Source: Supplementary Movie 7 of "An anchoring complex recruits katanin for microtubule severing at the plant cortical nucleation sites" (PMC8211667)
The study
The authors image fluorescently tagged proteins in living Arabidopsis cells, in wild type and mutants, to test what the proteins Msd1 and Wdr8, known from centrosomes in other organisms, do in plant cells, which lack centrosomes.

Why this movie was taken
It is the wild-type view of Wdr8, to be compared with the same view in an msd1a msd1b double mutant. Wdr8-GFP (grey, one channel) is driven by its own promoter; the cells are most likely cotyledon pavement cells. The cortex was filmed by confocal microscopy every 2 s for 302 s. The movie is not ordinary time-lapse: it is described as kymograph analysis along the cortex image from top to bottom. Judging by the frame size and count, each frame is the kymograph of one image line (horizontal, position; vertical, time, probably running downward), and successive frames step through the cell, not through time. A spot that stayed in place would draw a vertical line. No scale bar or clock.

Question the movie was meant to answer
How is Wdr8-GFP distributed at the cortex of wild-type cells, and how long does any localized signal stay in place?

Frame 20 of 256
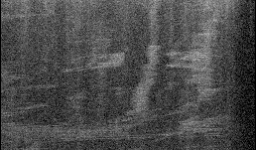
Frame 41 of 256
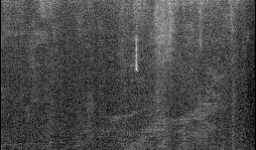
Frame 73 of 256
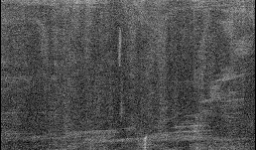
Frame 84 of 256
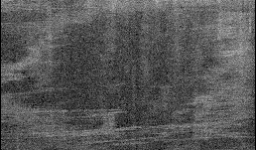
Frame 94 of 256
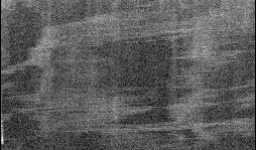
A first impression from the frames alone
Dwell times cluster near one minute, more tightly than random single-step unbinding predicts. Measured in the notes: among 35 clear complete stays the median is about 56 s and half lie between about 40 and 75 s. Calculation: a single-rate exponential with that median would put the middle half between about 23 and 112 s. Inference: release may need several steps in sequence (build-up, daughter growth, katanin recruitment, cutting) that work as a rough timer. Very short stays are easily missed and long ones are cut off by the 302 s recording, and both biases narrow the spread artificially. A few stays of 150-170 s could be a second class.

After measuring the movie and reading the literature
Visible Wdr8 spots usually leave after a minute
In one wild-type plant cell, 38 fully seen Wdr8 spots brightened gradually, vanished abruptly and lasted about one minute, with stay lengths more alike than random one-step loss predicts; slow brightening may hide some short stays, and the paper already plots a similar hump for the partner protein MZT1.

This single-channel movie of one cell cannot show what ends a stay, and the pattern is not cleanly repeated in a second movie. What it does show is a regular stay length among visible Wdr8 spots.

A protein that leaves by one random event has no memory: most stays are short, a few very long. The first reader saw clustering near one minute instead. Resliced into a time film, the kymographs give 53 stays against none in the inverted control. The 38 complete ones have quartiles of 40, 57 and 72 s, matching the hand count. Allowing for stays cut by the recording and ignoring those under 20 s, a single exponential is rejected (p=0.007), and the chance of leaving rises about five-fold from 20-40 s to 60-80 s. With a 30-s cut the evidence is borderline (p=0.07 or 0.03), and the dim half alone does not reject. No separate class of long stays is needed.

Spots brighten over about 15 s and vanish within about 2 s; 35 of 38 rose more slowly than they fell. Slow brightening is also the main trap, because a stay that ends early may never be seen. I added artificial exponential stays to the movie. A uniform 90-s ramp can imitate the spread, but makes long stays brighter (rho 0.68), and no such link is seen here (0.00, interval -0.38 to 0.34). Ramps of 45-60 s imitate it occasionally; ramps that differ between spots never did. Selection therefore contributes and remains a live rival.

Movie 5, of the partner Msd1a, speaks partly against a general rule: its 51 stays are broad, and its bright spots look humped only where brightness tracks dwell. In the two mutant movies sharp stays are almost absent (0 of 16 and 1 of 125 hits, against 46 of 53 here).

The source paper holds a likely reason. MZT1, a gamma-tubulin partner, stays about 14 s where no microtubule forms but peaks at 40-80 s where one does; release takes 63.8 +/- 32.3 s after nucleation, and katanin accumulates before detachment. Several events in series would give a hump. That the 38 stays are such sites is inference. I found no Wdr8 dwell distribution in the paper (Figs 1-3, Supplementary Figs 3-5). Purified human complexes have a similar lifetime but leave exponentially.

Verdict: real in this cell for visible spots, and largely expected from the MZT1 data. Whether Wdr8 itself makes release regular is untested; the published spreads (1.09 in wdr8, 0.61 in msd1a msd1b, 0.51 in wild type) point both ways.

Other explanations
1. Exponential stays made to look tight because short ones never become bright enough: about 25-30% as the main cause, and it surely contributes.
For: a uniform 90-s ramp gave 42/58/78 s and reached the observed LR in 50% of samples (from only 32 stays). Ramps of 45-60 s give rise times of 14-20 s, like the observed 15 s, and reached the observed relative spread in 14% and 8% of samples. Movie 5 shows the brightness-dwell link this predicts.
Against: observed rho here is 0.00 (95% -0.38 to 0.34); the 90-s ramp predicts 0.68. The 60-s ramp (0.35) lies at the edge of the interval and reached the LR in 2.5%; 45 s in 0%. With ramps varying between spots (median 60 s, 457 simulated stays) neither the spread nor the LR was reached in any sample, though rho<=0 occurred in 11%, so rho alone is weak evidence. Other ramp shapes were not tried.

2. Truncation and censoring alone: under 5%; included in the fit.

3. Photobleaching: about 3%. Mean signal falls 37%, but spots brighten then drop in about 2 s. Later starts tend to be shorter (68 vs 50 s, rho -0.29, p=0.08).

4. Two populations, brief non-nucleating and humped nucleating: refines the best explanation; fits Movie 5.

5. A separate 150-170 s class: not supported; some long traces flicker and may be merged re-dockings.

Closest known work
Nearest, PMC8211667 (opened): humped residence of nucleating MZT1 and release of 63.8 +/- 32.3 s at the same kind of site. Left as new: the stay-length distribution of Wdr8 itself in 38 stays of one cell, the test against one-step loss and the detection-bias test.

PMC10095862 (opened, passages): review; stepwise recruitment and timely release, no dwell distribution there.

PMC9930161 (opened, passages): human gamma-TuRC caps on dynamic minus ends last about 1 min but are fitted by a single exponential; different system.

PMC12425394 (opened, passages): array model; says two-stage nucleation cannot be parametrised from existing data.

PMC9897462 (tried, not open). Nakamura 2010, seen only as a citation, not found open; it may hold a wild-type residence distribution.

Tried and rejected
Noise (inverted control 0). Censoring alone. Flat-brightness exponential loss: quartiles 22/38/68 s, 42% of stays at or below 30 s. 30-s ramps: observed spread and LR in 0% of samples. Variable ramps: 0%. Second class of long stays. Bleaching as the clock. Dropped: Movie 5's bright spots as support, because brightness tracks dwell there. A check returned no output and was rerun as a check.

